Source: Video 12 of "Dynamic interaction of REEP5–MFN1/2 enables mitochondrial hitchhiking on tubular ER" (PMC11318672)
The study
The authors use live imaging of cultured cells to ask whether REEP proteins, a family of proteins that shape tubules of the endoplasmic reticulum (ER), have any bearing on how mitochondria are placed and how they move, and whether mitofusins (MFN1/2) are involved.

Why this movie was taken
It is one of a set in which different REEP proteins or mutants are switched on with doxycycline; this one is REEP6. A live human U2OS cell carries doxycycline-inducible mEmerald-REEP6, HaloTag-MFN2 (red, labels mitochondria) and an ER marker, BFP-KDEL. Only the red channel is seen in the frames supplied. Doxycycline (200 nM) and Trolox (5 µM) were added before imaging. Left panel, "- REEP6": a 10 min window before expression; right panel, "+ REEP6": a 10 min window after expression. Each panel has its own clock, 0 to 585 s, one frame per 15 s, laser-scanning confocal. White arrowheads, if present, are the authors' marks. Scale bars 5 µm.

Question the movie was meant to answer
How do the mitochondria move in each window, and does their movement differ before and after REEP6 expression?

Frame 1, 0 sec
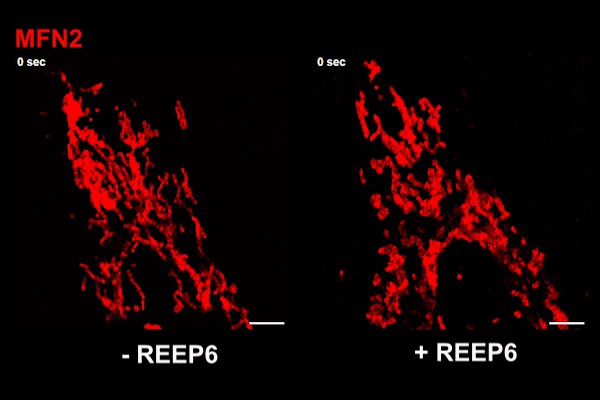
Mitochondria in this U2OS cell form a tubular network, lit here by HaloTag-MFN2, an outer-membrane GTPase that helps mitochondria fuse. In mammalian cells, kinesin and dynein carry mitochondria along microtubules, fusion and fission set their length, and contacts with the ER influence where they pause and divide. REEP6 is one of the proteins that shape ER tubules, so switching it on tests whether changing the ER alters mitochondrial placement and motion, perhaps through mitofusins. Neither the ER nor REEP6 is visible here, so REEP6 expression is taken from the panel label.

Before expression, the mitochondria are mostly long, thin and branched. Many run roughly parallel into the cell's tapering arm, probably along microtubules, while others arch around a dark area that is probably the nucleus. Dense bundles merge, so single organelles cannot be separated there.

After expression, the cell keeps a similar outline, but many mitochondria are already shorter, thicker and rounder, some of them isolated, with a dense band beside the presumed nucleus. This suggests more fission, less fusion or swelling; REEP6 could be responsible, but so could elapsed time, MFN2 overexpression or light stress, which Trolox is there to limit. One time point says nothing yet about motility.

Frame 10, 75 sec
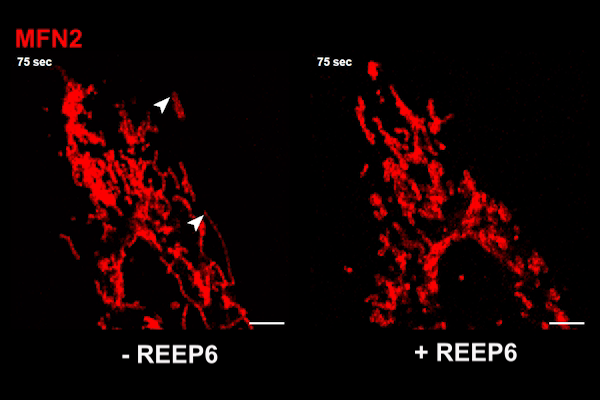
Before REEP6 expression, the cell moves a few mitochondria over long distances, and in both directions, while most of the network only shifts locally. One slender mitochondrion at the flank, level with the nucleus, leaves its neighbours and advances about 5 µm outward within 45 s, then nearly stops; a short mitochondrion beside it moves about 3 µm the opposite way in the first 15 s. On the opposite flank, a very thin tubule creeps at first, then its tip jumps roughly 4–5 µm toward the tapering arm between 60 and 75 s while its rear stays near the mitochondrial cluster. Run-and-pause behaviour at about 0.2–0.3 µm/s fits motor transport; a leading tip drawing out a thin tubule suggests kinesin or dynein pulling along a microtubule, though neither is visible. The isolated mitochondrion near the arm creeps only about 1–2 µm.

After expression, mitochondria mainly wobble and change shape in place, with local stretching in the arm. One tubule pokes about 2 µm over the nuclear edge at 45 s and is gone by 60 s, so membrane is still pulled out briefly, but no comparable long run appears. Reduced transport is plausible, but 75 s is short and crowding could hide movements.

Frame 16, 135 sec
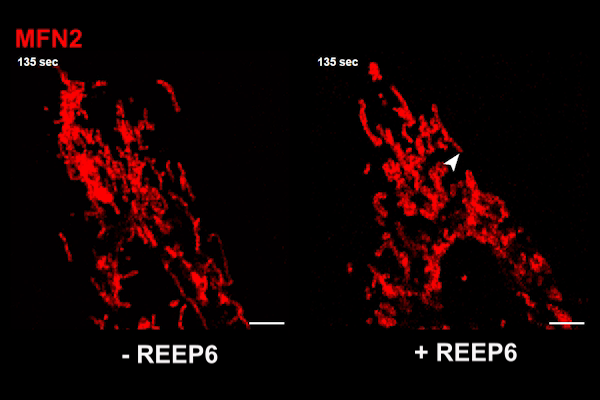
Before REEP6 expression, motor-driven movements continue but prove reversible. The thin tubule that had shot toward the tapering arm loses ground: its tip retreats about 3 µm over 60 s, bends toward a neighbouring mitochondrion at 120 s, then curls into a hook. That fits a tip losing its motor or microtubule grip so that membrane tension relaxes, though an opposing motor could also pull it back. The isolated mitochondrion near the arm keeps creeping forward. Its front moves about 2.5 µm and its rear about 1 µm, so it lengthens and curves, as if pulled mainly from the leading end. The earlier runner at the flank now shuffles back and forth. The perinuclear arch thins between 120 and 135 s, perhaps from a focus shift.

After expression, transport is not abolished: a mitochondrion at the cell margin sends out a fine straight tubule, whose tip advances about 3 µm along the margin between 120 and 135 s, away from the arm and toward the perinuclear network. Most others still wobble or bend in place.

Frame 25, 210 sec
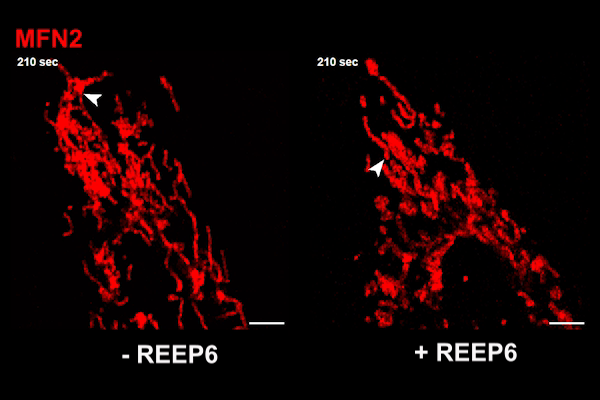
Before expression, the cell launches another fast outward run: a fine, straight tubule leaves the mitochondrial bundle and its tip advances about 5 µm toward the end of the arm between 195 and 210 s. At roughly 0.35 µm/s this fits microtubule-motor transport. By 165 s the hooked tubule on the opposite flank has given way to two separate strands, perhaps by breaking at its bend; the outer one stays a short stub while the inner one slowly lengthens toward the arm. The flank mitochondrion that ran first curls and then begins to move armward again, and the isolated mitochondrion near the arm stalls.

After expression, the marginal tubule advances about 2 µm more by 150 s and appears to bridge to the perinuclear mass by 180 s. Fusion is possible, but overlap would look the same. On the opposite margin, a long mitochondrion separates, probably by fission: a short piece stays behind while the longer part creeps 1–2 µm nucleus-ward. Both movements point inward, hinting at dynein, but two examples cannot establish a directional bias. Some mitochondria in the arm still elongate, so the network remains dynamic.

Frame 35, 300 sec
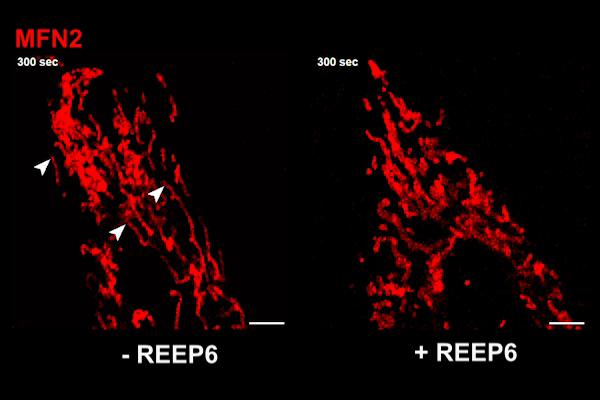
Before REEP6 expression, the cell keeps moving mitochondria in bursts toward the tapering arm. The slender flank mitochondrion that made the first run sets off again: it jumps about 3 µm by 240 s, sits almost still until 270 s, shifts about 3.5 µm within 15 s and another 1 µm by 300 s. This stop-and-go pattern suggests a motor re-engaging its track after a pause, perhaps once a tether lets go. On the other flank, the two strands left by the hook remain separate, which supports a break. At the arm's end, a fine tubule thrusts its tip about 3–4 µm farther by 240 s, but the extension is gone by 255 s, so the contact it seemed to make did not last. The isolated mitochondrion develops a lasting gap from 255 s, probably fission, though a thinned bridge could be too faint to see.

After expression, contacts and extensions are also short-lived. The marginal tubule's bridge to the perinuclear mass is lost by 225 s, a spike of about 2.5 µm reaches over the nucleus at 240 s and then shortens, and a thin tubule about 5 µm long lies outside the flank at 270 s only. Arm mitochondria straighten into longer strands, mostly by slow stretching or fusion.

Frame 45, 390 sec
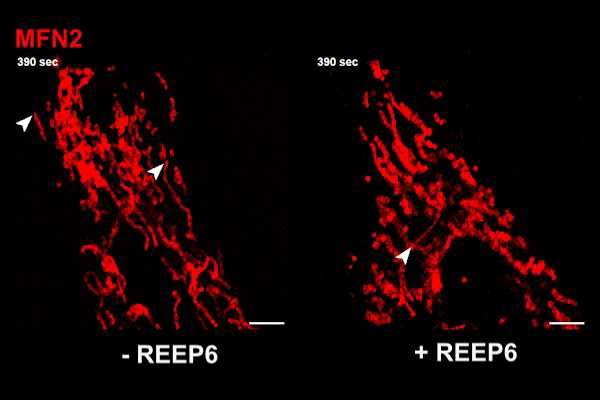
Before REEP6 expression, motor transport carries the flank mitochondrion away from the main bundle in another burst. Its leading tip jumps about 4 µm between 300 and 315 s, gains 1–2 µm more by 345 s, pauses with a curled front, then straightens and creeps on. The whole organelle travels, leaving it isolated beside the bundle, so this is transport rather than just tubule stretching. On the opposite side, a long strand moves its tip about 3 µm the same way while its rear stays in place, so it stretches rather than slides. The rear comes clear of the network between about 330 and 345 s, probably by fission or loss of an overlap.

After expression, mitochondria mostly bend, loop and rearrange locally until a fine tubule emerges from the central mass at 375 s. Its tip advances roughly 4.5 µm by 390 s, passing beside the nucleus while a thin link to the mass remains. At about 0.3 µm/s this matches the earlier runs, so motors can still pull mitochondrial membrane quickly. If REEP6 alters motility, it may change how often runs start or continue rather than their speed; ER contact is one possible reason, but it is not visible here.

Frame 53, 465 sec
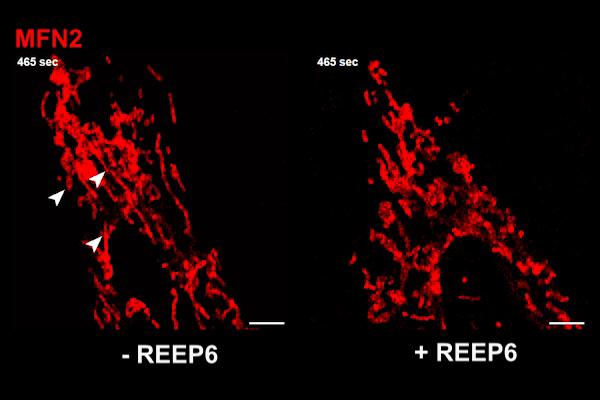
Before REEP6 expression, the cell combines transport with probable fusion. The isolated flank mitochondrion hooks over at its front at 405 s, moves 2–3 µm toward the arm by 420 s, then settles as an arc along the bundle, perhaps captured by a tether or changing tracks. On the opposite side, the long strand gains about 2.5 µm by 405 s by joining the short mitochondrion that lay just ahead; the two stay continuous to 465 s, which fits fusion better than a motor run, though overlap is possible. Between 450 and 465 s one tubule extends nucleus-ward from the bundle while another straightens beside the nucleus.

After expression, the fast tubule breaks from the central mass and travels as a whole: by 405 s its tip is about 5.5 µm farther along the nuclear margin and its rear lies where the tip had been. At nearly 0.4 µm/s this is as fast as any run before expression. It then backs up slightly, curls and merges visually with neighbours by 465 s. A flank tubule also extends 2–2.5 µm by 420 s, and its outer 3 µm stands apart by 450 s, probably by fission. A small mitochondrion appears over the presumed nucleus at 450 s, most likely entering focus. Arm strands shorten or bunch.

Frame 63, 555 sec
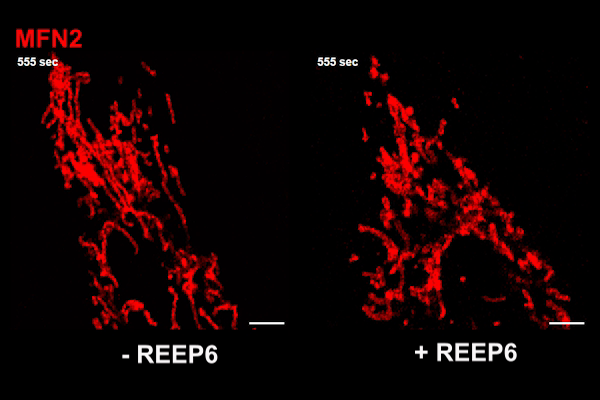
Before REEP6 expression, the cell produces a burst of mitochondrial motility, with three tubules, marked by the authors, moving within a minute. A flank tubule shoots 5–6 µm toward the cell body by 480 s, then loses about 3.5 µm within 15 s and shortens further by 540 s, probably recoiling as its motor lets go. A second extends about 4 µm toward the bundle, bends over the nucleus, gains about 4 µm more between 495 and 510 s, then slows and curls, perhaps changing tracks. A third leaves the bundle toward the nucleus, its tip jumping 5–6 µm between 510 and 525 s. These speeds, near 0.3–0.4 µm/s, fit motor pulling.

After expression, most mitochondria still reshape in place. A flank strand that was already present straightens and extends its outer end about 2 µm by 555 s, through slow stretching, and one small mitochondrion overlying the presumed nucleus shifts about 3 µm between 525 and 540 s as a whole. Long runs are therefore rarer rather than abolished. Tethering could explain that, but so could fewer engaged motors, crowding or cell condition, and nothing seen here distinguishes them.

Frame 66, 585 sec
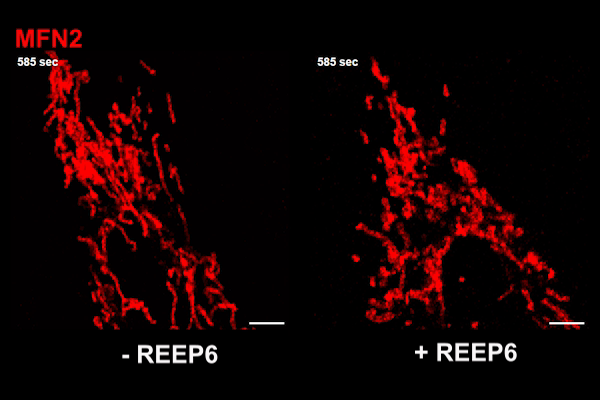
Before REEP6 expression, the cell's burst of motility subsides. The tubule drawn over the presumed nucleus loses about 1 µm and curls at its tip instead of resuming its run, as if a motor had lost its grip. Along the nuclear margin, a strand extends about 2 µm by 570 s and meets a curved mitochondrion. The contact holds at 585 s, so fusion is possible, but overlap is not excluded.

After expression, the small mitochondrion over the nucleus swings 2–3 µm toward the flank within 15 s, touches the network at 570 s, then stalls and stands apart again. In the arm, another small mitochondrion jumps about 2 µm outward, then nearly stops. Short motor-driven steps therefore persist, while nearby mitochondria thicken into a clump.

Over the full windows, long runs are fewer after expression but short, local movement continues. ER tethering is one explanation, but in Cos-7 cells ER contact sites are where the kinesin KIF5B pulls out thin mitochondrial tubules (PMC7478960), so more contact need not mean less movement. Shorter mitochondria, crowding or elapsed time could contribute, and a single cell cannot separate them.

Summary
U2OS mitochondria, marked by HaloTag-MFN2, form a network that is probably moved along microtubules by kinesin and dynein (not visible here) and reshaped by fusion and fission. Before REEP6 expression, the cell keeps most mitochondria near their neighbours but sends out long runs in bursts. Tips jump 4–6 µm within 15 s at 60–75, 195–210, 300–315, 465–480 and 510–525 s, about 0.3–0.4 µm/s. Runs go toward the arm and toward the nucleus, and several end in pausing, curling or recoil, as at 75–135 and 480–495 s. One flank mitochondrion travels as a whole organelle, about 25 µm along the flank between 0 and 420 s, in bursts separated by pauses.

After expression, mitochondria are shorter and thicker from 0 s, though arm strands straighten by 300 s and bunch again by 465 s. Most wobble, bend or clump in place. Exceptions are a marginal tubule at 120–150 s whose bridge is lost by 225 s, a tubule that advances about 10 µm in total at 375–405 s and breaks free, a flank tubule that extends and detaches by 450 s, and small steps over the presumed nucleus at 525–570 s.

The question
Movement differs between the windows: before expression, mitochondria make repeated, bidirectional long runs, whereas after expression they mostly reshape locally, with only occasional fast runs (120–150, 375–405 s). The authors mark about ten movements before and four after. Local remodelling does not fall: roughly 1% of mitochondrial area appears in new places at each step in both windows. Because the remaining runs are as fast, the difference seems to lie in how often runs start or continue. In the companion movies, REEP5 gives the opposite result, with many more long runs and about three times as much newly occupied area, while a REEP5 mutant changes little. So REEP6 does not reproduce the REEP5 effect here. The movie answers partly: with one cell per condition it cannot show that REEP6 causes the drop, since time, light exposure and mitochondrial shape also differ, nor reveal ER tethering or test MFN1/2. Crowding may hide some movements.

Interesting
1. Tips often lead while the rear stays put, then recoil or curl (75–135, 480–495 s before expression). This resembles KIF5B-driven dynamic tubulation, seen in Cos-7 cells to arise at ER contact sites (PMC7478960). I am fairly sure of the behaviour, less of the cause. Imaging microtubules and ER together, while inhibiting kinesin-1 or dynein, would test it.

2. Mitochondria are already shorter and thicker at 0 s after expression, yet arm strands straighten by 300 s. A crude width measure, which crowding also raises, goes up similarly in the REEP5-mutant movie, so thickening may not be specific to REEP6. Confidence is moderate for shape, low for REEP6 as cause. Measure length against REEP6 level, with a doxycycline-treated line lacking the REEP6 transgene and with DRP1 blocked.

3. The fast tubule after expression loses its link to the central mass by 405 s, its rear then lying where its tip had been, and it stalls and curls by 465 s. A whole mitochondrion can therefore still be carried at full speed; what may be rare is getting started. Confidence is moderate for the movement, low for REEP6 limiting it. Faster volumetric imaging with a matrix photoactivation marker would confirm the break; ER contact reporters would test for tethering.

